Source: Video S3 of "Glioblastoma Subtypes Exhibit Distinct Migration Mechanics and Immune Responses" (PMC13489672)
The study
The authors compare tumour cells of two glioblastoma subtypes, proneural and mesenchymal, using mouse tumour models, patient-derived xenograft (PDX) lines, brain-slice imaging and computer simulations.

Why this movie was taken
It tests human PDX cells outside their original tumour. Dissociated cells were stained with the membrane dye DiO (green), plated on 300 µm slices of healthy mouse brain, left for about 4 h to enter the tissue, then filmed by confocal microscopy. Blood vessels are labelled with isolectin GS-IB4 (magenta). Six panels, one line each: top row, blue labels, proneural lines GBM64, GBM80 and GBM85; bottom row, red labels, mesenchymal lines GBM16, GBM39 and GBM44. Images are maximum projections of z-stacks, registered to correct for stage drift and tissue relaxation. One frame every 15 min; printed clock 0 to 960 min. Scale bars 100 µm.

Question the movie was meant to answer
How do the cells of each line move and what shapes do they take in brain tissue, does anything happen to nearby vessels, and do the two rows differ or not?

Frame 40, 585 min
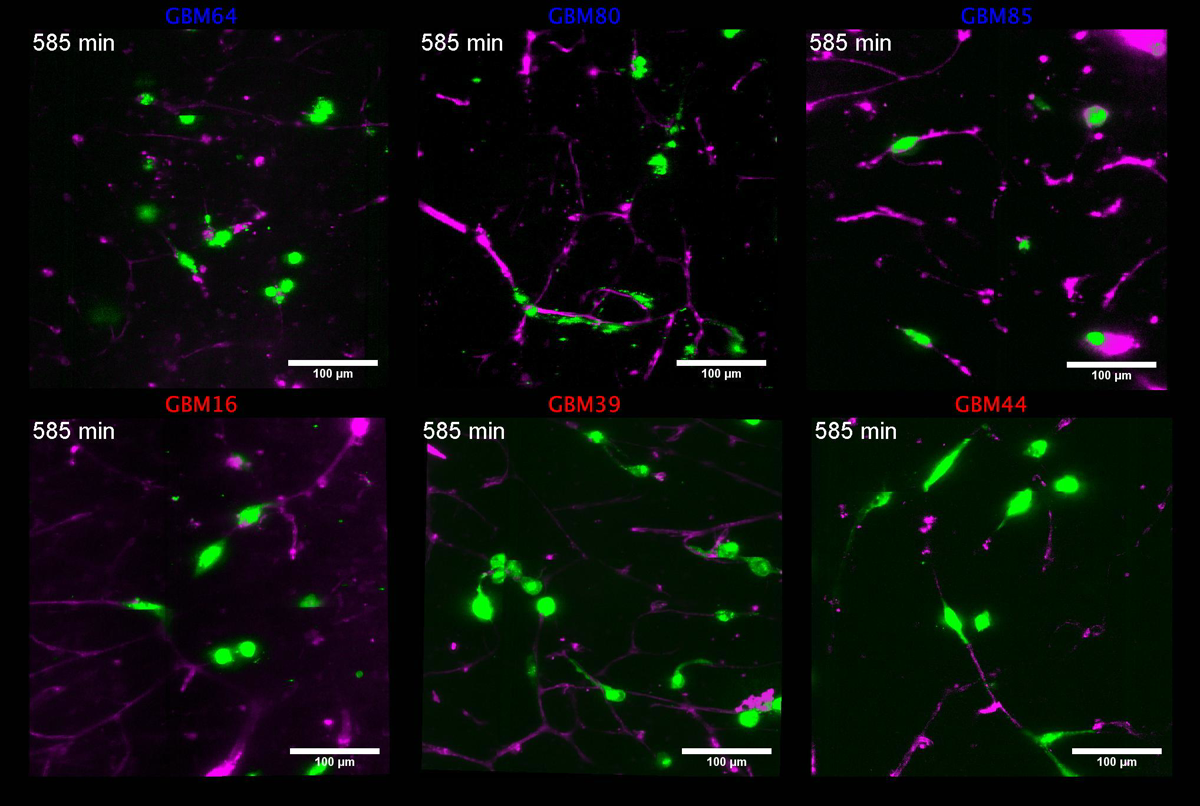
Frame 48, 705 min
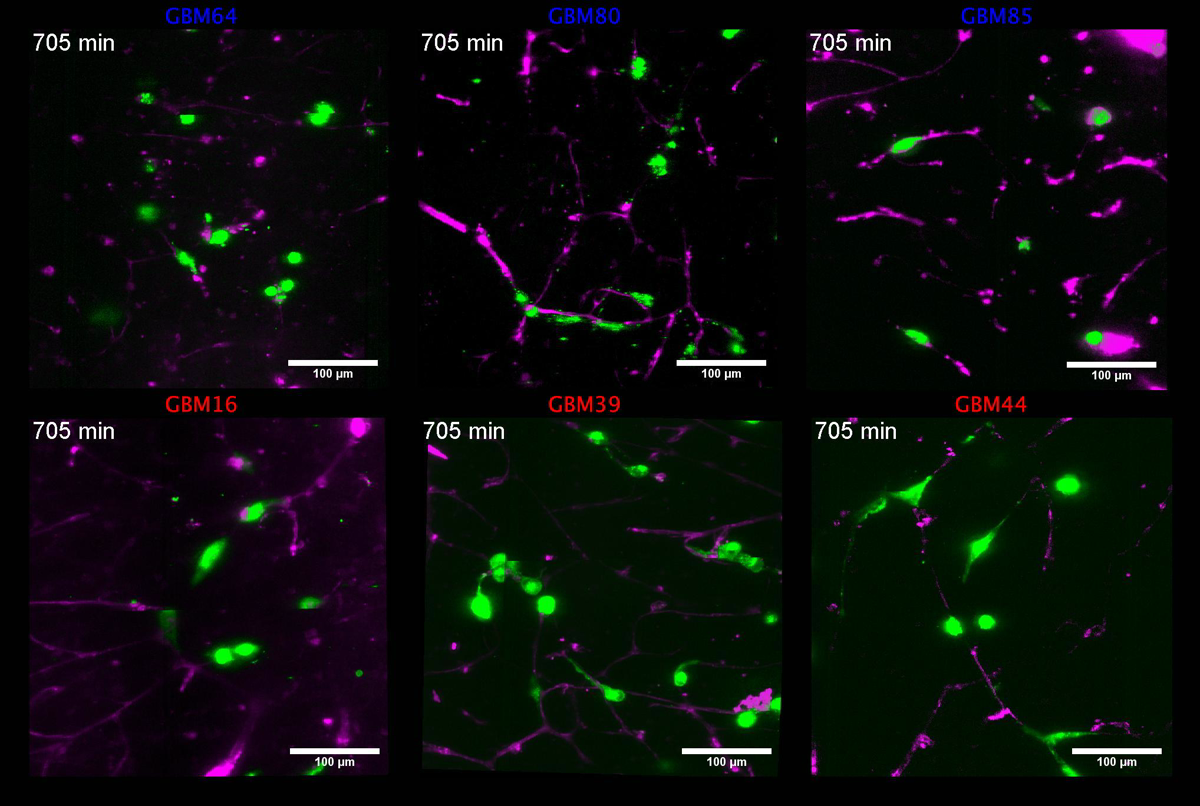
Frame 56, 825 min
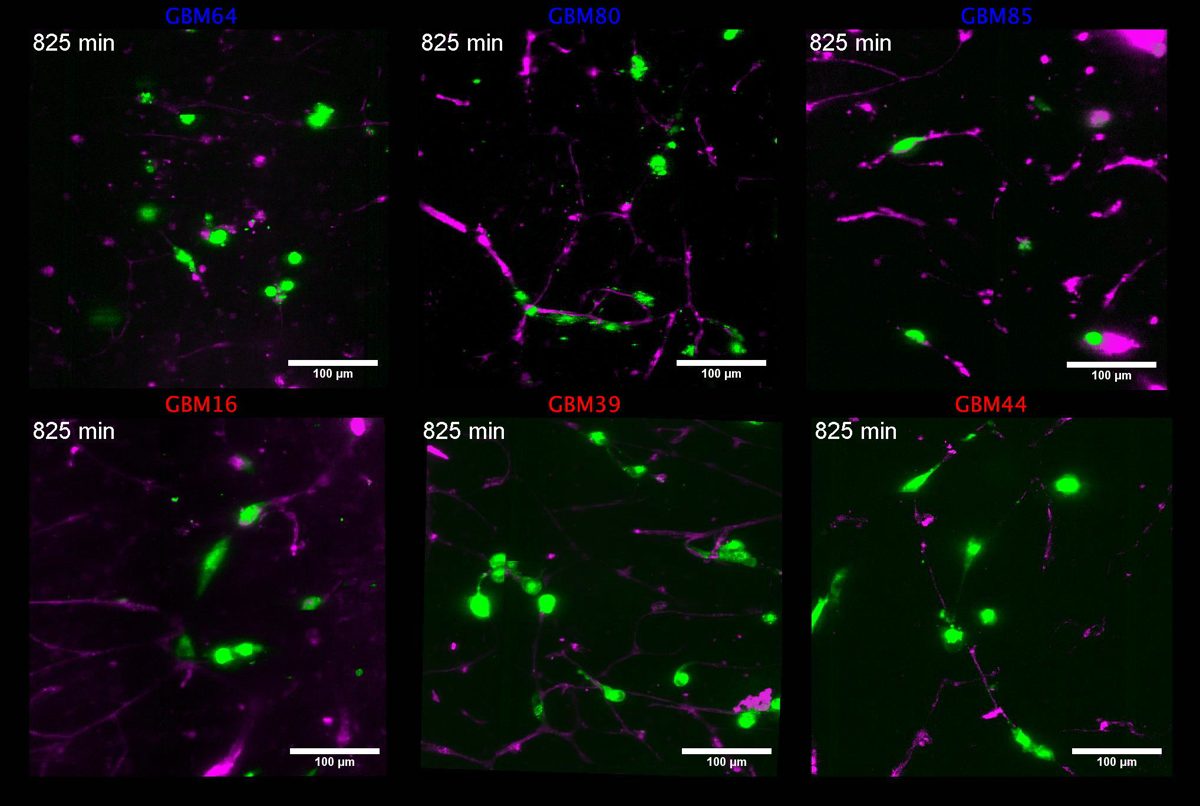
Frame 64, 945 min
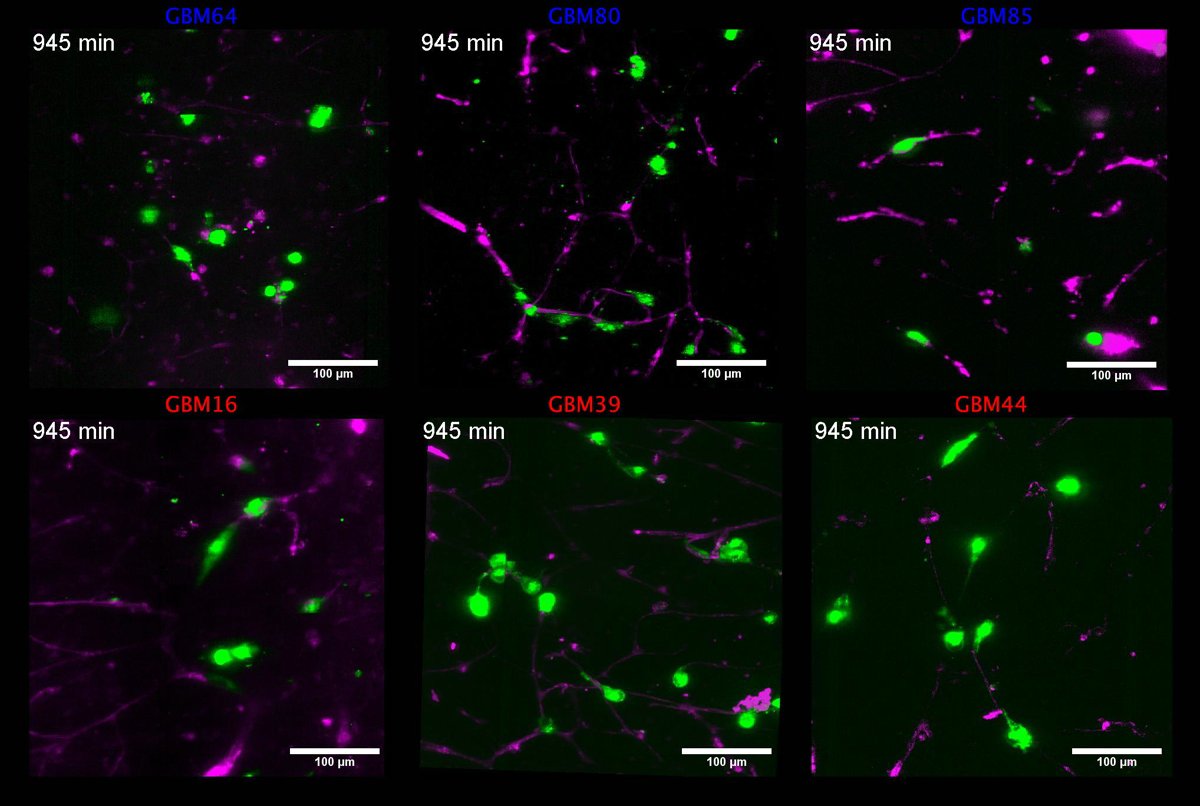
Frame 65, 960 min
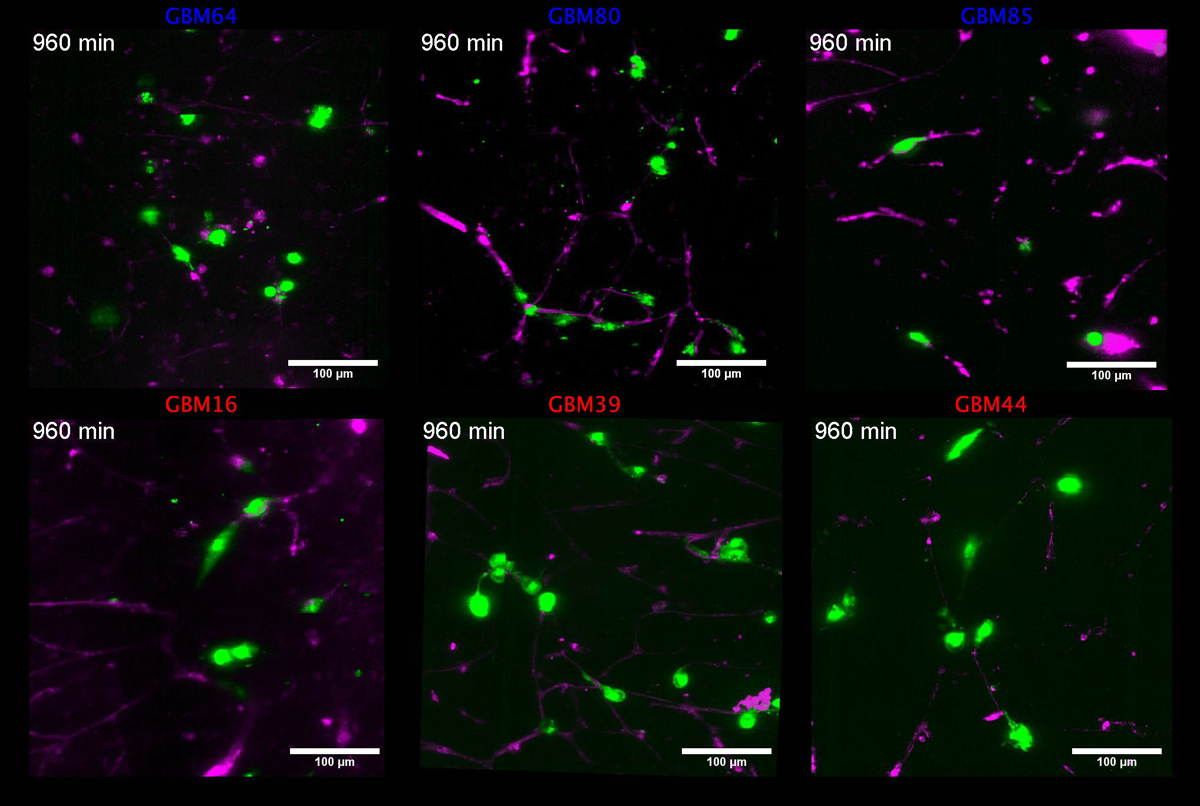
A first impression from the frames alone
A cell leaves a DiO-labelled remnant on its track and later returns to that spot. Seen: as the upper spindle backs down its capillary, a small DiO piece stays at the place its rear process had reached. It is visible in nearly every sampled frame from about 645 to 900 min, and the cell then glides back until its tip reaches that position by about 930 min. The lower pair and central cell also reverse along earlier paths. Established in other cell types: migrating cells can leave membrane and matrix footprints that bias later movement. Inference: GBM44 shuttling may be guided by its own deposits or by a retained tether, rather than being random reversal. A linear capillary alone would also force retracing.

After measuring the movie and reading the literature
Tumour cell drops a tail piece, later re-covers it
One glioblastoma cell sliding along a brain capillary left a roughly 10 µm piece of its stretched tail on the vessel for about five hours and then slid back over it, but nothing in the film shows that the piece steered the cell.

The idea that the remnant guides the cell cannot be tested properly here: it needs many reversals, or a choice between visited and unvisited capillary, and this movie offers one event in one cell. What can be tested does not support it.

The event itself is real, 1 of 1 cell followed. A mesenchymal PDX cell (GBM44) on a capillary draws out a thin upper tail. Between 555 and 645 min the tail thins and parts: its dimmest point falls from 177 grey levels to background, while the far end stays bright. A piece roughly 10 µm long then stands alone in 21 of 21 frames, 600-900 min, drifting with two other marks on the vessel. The cell backs to the capillary junction, starts back at about 780 min, and joins the piece at 915-930 min.

A retained tether should give signal in the gap. None is seen beyond likely leak of the vessel label into green, though the same measurement shows beads on a neighbour's retracted tail; a tether below resolution remains possible. A guide should relate to turning or stopping. The later turn began with the tip 60 µm away, and the cell ended about 10 µm beyond the piece. All 48 of 48 positions vacated by the tip were re-covered, so on one line the return carries almost no information. The central cell had not revisited its beads by the end.

Three measurements go the other way. The rear edge stalls for about 30 min as the piece is joined. The cell's previous turn was next to a green dot at the capillary corner, where the capillary also bends. And the remnant's site was under saturated green before 600 min, so an older labelled body is not fully excluded.

The simplest account, inferred, is incomplete rear release: the tail snaps during retreat and is overrun after an unrelated reversal. Why it broke, why the cell turned, and whether the piece was absorbed are untested.

No repeat was confirmed in S1 or S2; an earlier piece at frames 3-7 is of unclear ownership. The paper's PDX text, legends and Figure S4 do not mention remnants; main Figures 4 and 5 could not be viewed. Footprint-driven oscillation, membrane tracks read by cancer cells and glioblastoma retraction fibres are published with tests this movie lacks. What remains new is only the setting.

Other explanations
1. The remnant or unseen deposits guide the return: about 8%. For: return, contact, rear stall; an earlier turn at a green corner dot. Against: the later turn began 60 µm away and the cell went 10 µm beyond. The decisive test (choice between visited and unvisited branches, or many turns against chance) cannot be run with 1 cell and 2 turns. The central cell left beads from frame 47 and had not returned by frame 65.
2. A thin tether pulls it back: about 5%. Against: no signal in the gap. Not excluded below resolution.
3. Older DiO debris or a labelled host/pericyte body uncovered by the cell: about 10%. For: the site was always under saturated green earlier, and an unrelated green dot sat nearby from frame 1. Against: continuous with the tail, with a neck thinning over several frames.
4. Migrasome: about 2%. Roughly 10 µm is far larger than usual (established knowledge), though blur and saturation enlarge it. The brightness rise could be swelling or focus.
5. Registration, bleaching or display artefact: below 2%; present in all 21 frames and sharing the drift of vessel marks.

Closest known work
Nearest: PMC8257581 (opened): MDCK, Caco2 and some RPE1 cells oscillate on 1D lines and leave long-lived footprints (fibronectin, laminin) that bias their path, tested on conditioned substrates. Same: to-and-fro on a line. Differs: there cells reverse at the edge of the visited domain, and the footprint is matrix, not a visible tail piece.
PMC10431708 (opened): fibroblasts leave membrane tracks from retraction fibres that cancer cells adhere to, engulf and follow. Differs: other cell type, thin tubules, controlled tests.
PMC10826056 (opened): glioblastoma cells make retraction fibres and migrasomes, in cultured lines in the passages read. Differs: smaller structures; no capillary, no return.
PMC6818150 (opened): U251 cells in mouse slices associate with and deform vessels; no remnants in the passages read.
PMC9091308 (abstract opening only): EV-rich trails of breast cancer cells.
LEFT AS NEW: only the setting, one roughly 10 µm tail piece of a patient-derived glioblastoma cell on a brain capillary, lasting 5 h and re-covered by its maker.

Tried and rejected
Tether search: nothing above vessel cross-talk, with a working positive control.
Frames 3-7 piece: I first read it as a second piece from the same cell. On closer view the strand runs between this cell and the left cell, so its owner is unclear, and it is no longer counted.
Automatic count over six panels: 0, 7, 0, 3, 7, 4 candidates for GBM64, 80, 85, 16, 39, 44. Two GBM39 sites seen by eye were a varicose process still on its cell and a cell passing another process; most others were not checked by eye, so no rate is claimed.
GBM44 pixel baseline: 30% of vacated pixels re-covered in 5-20 frames; not a matched control for one track.
Speed change at the remnant: not measurable, because joining itself makes the tip jump 17.8 px.
Lower GBM44 pieces: from a cell that turns irregular at frames 51-59, no clean reversal.
Display caveat: in GBM44, GBM39 and GBM16 none of the sampled saturated green pixels has magenta (0 of 15,524, 21,330, 14,350), unlike GBM80 and GBM85 (47%, 18%), so isolectin seems masked under cells. The magenta clump at 45 px comes and goes with cell cover and should not be read as a deposit.

